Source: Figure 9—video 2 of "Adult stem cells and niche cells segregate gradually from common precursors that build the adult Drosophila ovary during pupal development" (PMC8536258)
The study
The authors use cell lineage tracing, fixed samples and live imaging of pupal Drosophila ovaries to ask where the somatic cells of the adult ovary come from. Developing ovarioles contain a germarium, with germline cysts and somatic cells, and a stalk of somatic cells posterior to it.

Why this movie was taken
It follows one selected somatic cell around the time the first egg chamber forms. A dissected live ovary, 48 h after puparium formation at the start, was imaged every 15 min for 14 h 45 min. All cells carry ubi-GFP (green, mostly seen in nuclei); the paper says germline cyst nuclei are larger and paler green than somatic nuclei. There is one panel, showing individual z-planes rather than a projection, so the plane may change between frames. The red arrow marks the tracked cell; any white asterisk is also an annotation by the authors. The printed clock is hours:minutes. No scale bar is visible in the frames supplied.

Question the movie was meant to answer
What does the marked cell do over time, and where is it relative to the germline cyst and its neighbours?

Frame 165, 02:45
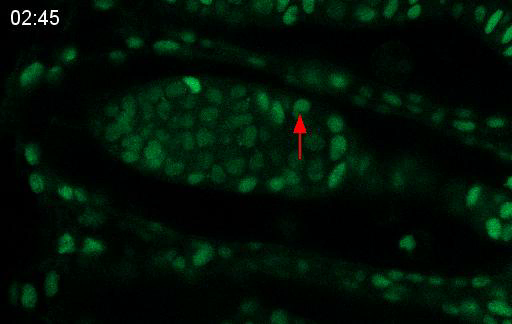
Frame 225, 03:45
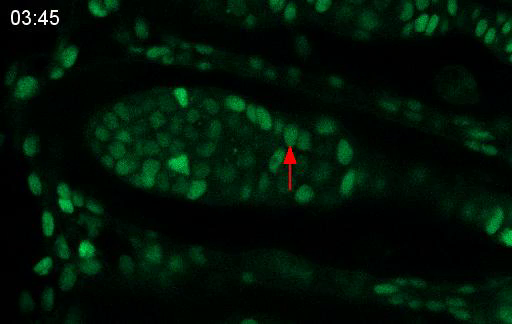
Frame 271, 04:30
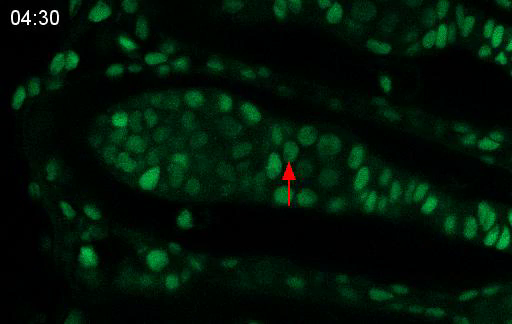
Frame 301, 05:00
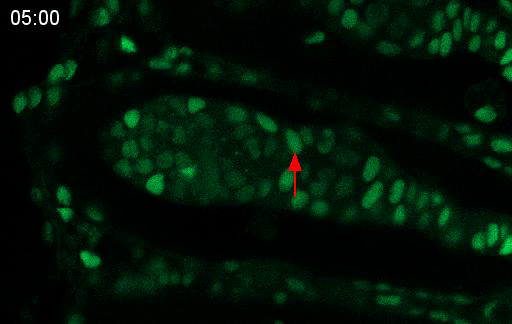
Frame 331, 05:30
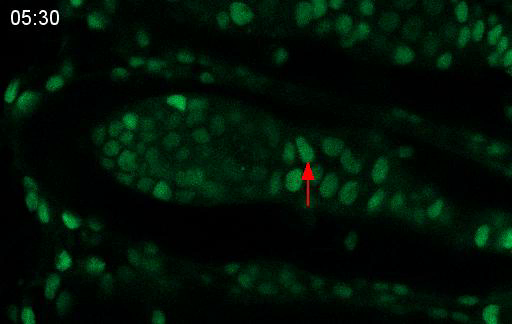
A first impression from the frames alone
The first cyst passes a rim cell that stays with the germarium, instead of carrying its covering out with it. Frames: between 02:45 and 05:00 the posterior cap becomes roughly twice as far behind the marked cell, and pale nuclei fill the gap. The cell's distance to the germarium tip does not grow. It starts at the cyst's side and ends at its anterior corner. Knowledge: in adults, follicle cells enclose a cyst inside the germarium and bud with it. Inference: the cyst slides through a somatic collar into cells behind it, so its early side neighbours need not become its follicle cells. Whether the germline moves itself, is pushed by cysts ahead, or is pulled by the cells behind is unknown.

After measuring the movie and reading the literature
Germ cells slide past neighbours before first budding
In the pupal fly ovary the oldest germ-cell cluster slides out past one tracked support cell that began on its surface, leaving that cell between the ovary tip and the new egg chamber, as the authors themselves report.

What could not be tested comes first: these are nuclear-label movies without a germline membrane marker, an adult control or any perturbation, so nothing here says what moves the cyst. The movement itself is real, and it is one of the source paper's stated conclusions.

The movie follows one cell. Its focal plane jumps just before the reader's window, so only times from 02:45 on are compared. From 02:45 to 05:00 the distance from the marked nucleus to the posterior cap rises from 48 to 87 px (1.8-fold), while its distance to the germarium tip is 202 px at 02:45 and again at 08:15 (range 190 to 227). Two details of the first reading need narrowing. The pale nuclei in the gap do not accumulate gradually: 5 or 6 until 04:30, then 10 to 11. And the cell does move away from the tip after about 09:00, ending in the neck between germarium and egg chamber.

A changing section alone would not give sliding in three dimensions. In the 3D rendering of the same ovary, both measured cells slip forward on the cyst, red from +5 to -62 px and pink from +49 to -20 px. Over 02:45 to 08:15 the cyst advances 138 px against 6 px of anterior-germarium drift, red 59 and pink 68. In a second ovary one rim cell keeps its place while a cell behind the cyst moves back, the gap growing from 30 to about 60 px.

The same data limit the interpretation. Red and pink are carried almost half as far as the cyst, and pink later slips partly back, so there is no rigid collar. The authors' tracks leave pink and lower yellow on the egg chamber and lose red after 10 h. Sliding is therefore not exclusion. Exclusion rests on four cells tracked by the authors, including this one.

The paper reports all of this: the cyst 'slid past cells', this cell 'began on the posterior cyst and ended in the secondary EGC', anterior crown cells pass to the next cyst while posterior crown and stalk cells cover the first, unlike adult budding. Fixed tissue agrees, the stalk loses cells as the cyst moves, and similar sliding precedes and follows this stage. The second cyst leaves with some associated cells, so exclusion should not be generalised. The nearest other paper opened cites the stalk contribution. Only the question of force is open, and it is a question, not a finding.

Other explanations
1. Changing section only. For: plane changes at each step, jump at 02:45, and the nuclei count in the gap rises abruptly rather than gradually. Against: sliding appears in the 3D rendering and in z-projected clones. About 0.03. 2. Mis-tracked cell. For: 15 min steps, one division, one daughter followed. Against: the gap has doubled by 05:00, before mitosis at 07:45; other cells agree. About 0.03. 3. Sample drift. For: raw 3D positions drift 35 to 57 px in the first 2.75 h. Against: only 6 to 23 px of drift, depending on the reference region, from 02:45 to 08:15, against 138 px for the cyst. About 0.02. 4. Somatic cells crawling forward over the cyst, as well as or instead of cyst movement. For: the paper says anterior EGCs 'move past the cyst' and stalk cells move onto it. Against as sole cause: the cyst moves about 132 px relative to the anterior germarium. A mixture is likely and not separable here. 5. Cyst swelling alone. Against: its centroid translates; may contribute.

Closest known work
PMC8536258 (opened, the source): same cell, movie, conclusion and adult contrast; it does not give these pixel distances or say what moves the cyst. What is left as new is only the measurement, not a finding. PMC13535104 (opened by passages): pupal follicle waves by lineage; cites the source for basal stalk cells contributing follicle cells and suggests the same for posterior patches; no live sliding in the passages read. PMC6918751 (search only, not opened): integrins in egg chamber and stalk shape. PMC7648648 (search only): adult ovary cell atlas.

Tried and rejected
Tip distance before 02:45 (plane-dependent). Cap at 05:30 (dim seeds). Fig 9 video 3 as an independent repeat (same ovary). White label in Fig 8 video 1 (detector switches between marks). First drift script failed and was rerun (step correlations 0.39 to 0.73, so drift is approximate). Nuclei count as support for gradual filling: flat until 04:30, not supportive. A static collar for all rim cells: contradicted by red and pink. Searches for force or cyst migration found no paper that tests it (limited to open-access titles and abstracts).

